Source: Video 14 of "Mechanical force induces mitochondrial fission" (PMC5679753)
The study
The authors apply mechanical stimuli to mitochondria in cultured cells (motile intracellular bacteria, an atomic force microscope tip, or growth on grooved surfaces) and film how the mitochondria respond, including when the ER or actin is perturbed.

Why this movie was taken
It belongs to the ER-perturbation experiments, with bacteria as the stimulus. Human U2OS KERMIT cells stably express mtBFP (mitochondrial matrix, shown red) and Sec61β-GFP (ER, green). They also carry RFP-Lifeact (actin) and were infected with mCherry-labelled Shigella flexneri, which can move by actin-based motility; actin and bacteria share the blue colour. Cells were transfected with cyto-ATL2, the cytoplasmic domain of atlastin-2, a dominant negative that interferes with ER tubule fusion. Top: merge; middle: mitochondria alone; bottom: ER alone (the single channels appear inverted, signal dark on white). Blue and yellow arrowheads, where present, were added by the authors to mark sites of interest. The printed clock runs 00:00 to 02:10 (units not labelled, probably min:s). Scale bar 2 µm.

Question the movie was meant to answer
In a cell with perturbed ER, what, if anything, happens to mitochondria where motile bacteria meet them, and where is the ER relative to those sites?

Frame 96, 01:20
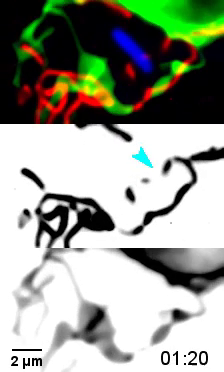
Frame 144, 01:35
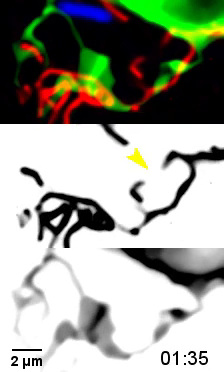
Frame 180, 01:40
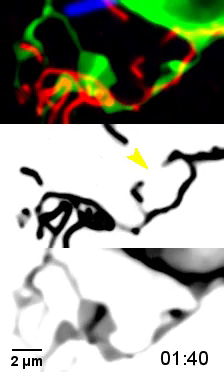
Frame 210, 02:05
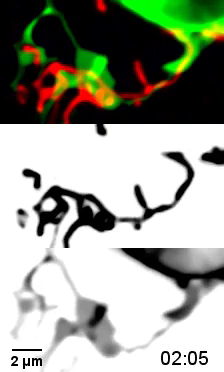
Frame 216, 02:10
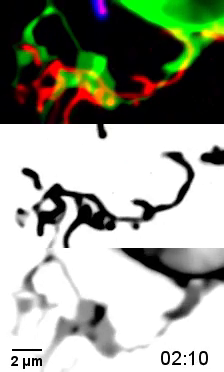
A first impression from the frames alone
A second mitochondrial separation coincides with ER spreading along the arm, with no bacterium nearby. Seen: the join made at 00:30 is thin at 02:00 and open at 02:05. In the same 5 s step the dense ER knot beside the arm becomes a broad tongue reaching the perinuclear ER along the arm's curve, ending about where the gap appears. Known: ER contact often precedes fission. Inference: the same mitochondrion may show ER-associated separation here and resolvably ER-free separation at the marked site, so cyto-ATL2 would not have abolished the ER route. The ER movement might instead pull on a loose contact, or the timing may be chance.

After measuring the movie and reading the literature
Two mitochondria part after a brief join
At one site in one movie, two mitochondria that had been joined for about 90 seconds came apart with no bacterium in view, and most of the opening was seen one frame before the main spread of endoplasmic reticulum (ER) beside them, so the spread probably did not start it.

What this movie cannot show comes first. It has no outer-membrane, DRP1 or matrix-exchange marker, so neither a true fusion nor a true fission can be tested, and there is one such parting, in one cell, sampled every five seconds. No other movie opened carries both bacteria and ER.

The first reader saw mitochondria part at a second place, long after the bacteria had passed, while ER spread beside them. Both events are real, but their order does not favour the causal reading.

The join appears at 00:30, when bacteria have pushed the bent arm against its neighbour; they were clearly apart at 00:25. It weakens and recovers at 01:20-01:25 and 01:45-01:50. It then drops from 244 at 01:55 to 37 at 02:00 and 2 at 02:05, on a 0-255 scale. By 02:00 the ends are about 0.57 µm apart at half-maximum. The same rule detects the authors' marked separation.

The ER tongue grows from a strand present since 00:45, thickens from 01:35 and jumps between 02:00 and 02:05. Among the 11 steps with bacteria far from the join, that jump is the largest ER change there. It comes one frame after the main opening. The reader said a gap opening before ER arrived would refute the idea; for the tongue that is nearly what is seen, with a faint residue at 02:00.

ER does not arrive at the join either. Dense perinuclear ER lies there throughout and falls as the gap opens. At the marked site ER is essentially absent, so that contrast holds. But overlap with such dense ER says little about cause.

Some measurements favour the reader. Thickening precedes the final failure by about 25 s, and the upper arm shifts 0.23 µm as the tongue arrives, so ER may have widened the gap even if it did not begin it.

I favour a temporary contact or fusion that comes apart, at about 65%. Fusion followed by fission is ordinary without any stimulus, and both occur at ER contacts. The paper discusses only the marked ER-free site. Figure 4D prints the gap and tongue without comment, and its Discussion already allows ordinary ER-driven fission beside force-driven fission. This is a minor, unmarked event of a known kind.

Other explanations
1) ER-associated fission by the perinuclear ER already under the join: about 15%. For: ER covers the site throughout; ER-marked fission is established. Against: overlap is expected for nearly any mitochondrion in such dense ER; ER signal falls as the gap opens.
2) ER advance pulls or cuts the join: about 12%. For: thickening from 01:35; largest of 11 bacterium-distant ER steps adjoins the opening; arm shift with the tongue. Against: the jump follows the main opening, and ER does not rise at the join.
3) Display or focus artefact: about 8%. For: images look clipped; the Methods allow background subtraction and denoising; Video 18's legend describes matrix-free bridges with continuous outer membrane. Against: no drift, no progressive loss of local matrix signal (540 at 02:00 against 526-614 from 01:20 to 01:55), and ends 0.8 µm apart.
A shared cause (local relaxation after the bacterium leaves) could lie behind the best explanation or rival 2; it has no separate probability and was not tested. No actin or bacterial signal is visible at the join (blue 3.0-6.8 of 255).

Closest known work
Nearest: PMC3359327 (opened in passages). In HeLa and MEF cells, fusion followed by fission ('kiss and run', credited there to Liu et al. 2009) is 0.24 of sequential events in HeLa. Same: join, then parting within about a minute or two, no stimulus needed. Differs: no ER label, bacterium or cyto-ATL2. Left as new: one such parting on perinuclear ER in an infected cyto-ATL2 cell.
PMC5679753 (opened in passages): same movie and Figure 4D; reports the marked ER-free fission, not this second parting.
PMC9725753 (opened in passages): fission and fusion share ER-contact nodes; no bacterium or cyto-ATL2.
PMC8429648, PMC4574297, PMC3654481 (not opened, abstracts): ER contacts in mitochondrial division.
PMC13423487 (not opened, abstract): ATL2 in mitochondrial transport at ER contacts.
PMC3366560 and PMC7147108 were tried from memory and are not in the open collection.

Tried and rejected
A neck width spanning arm and join mixed in thinnings further down the arm; replaced by a join-only measure. My earlier wording that the arm keeps its shape was wrong: its upper part moves 3.4 px at 02:05. My earlier 'bacterium-free after 00:50' count was wrong, as bacteria were near until about 01:05; it is now 11 steps from 01:15. Duplicate frames 48-53 were excluded. Compression residue as the 02:00 ghost: not supported, as it is identical in the frames sampled. Matrix bleed-through as the ER signal at the join: unlikely, since the bright mid-arm has ER 0-20 before the tongue. ER change as noise: rejected. Correlations were not used, since the series trend.

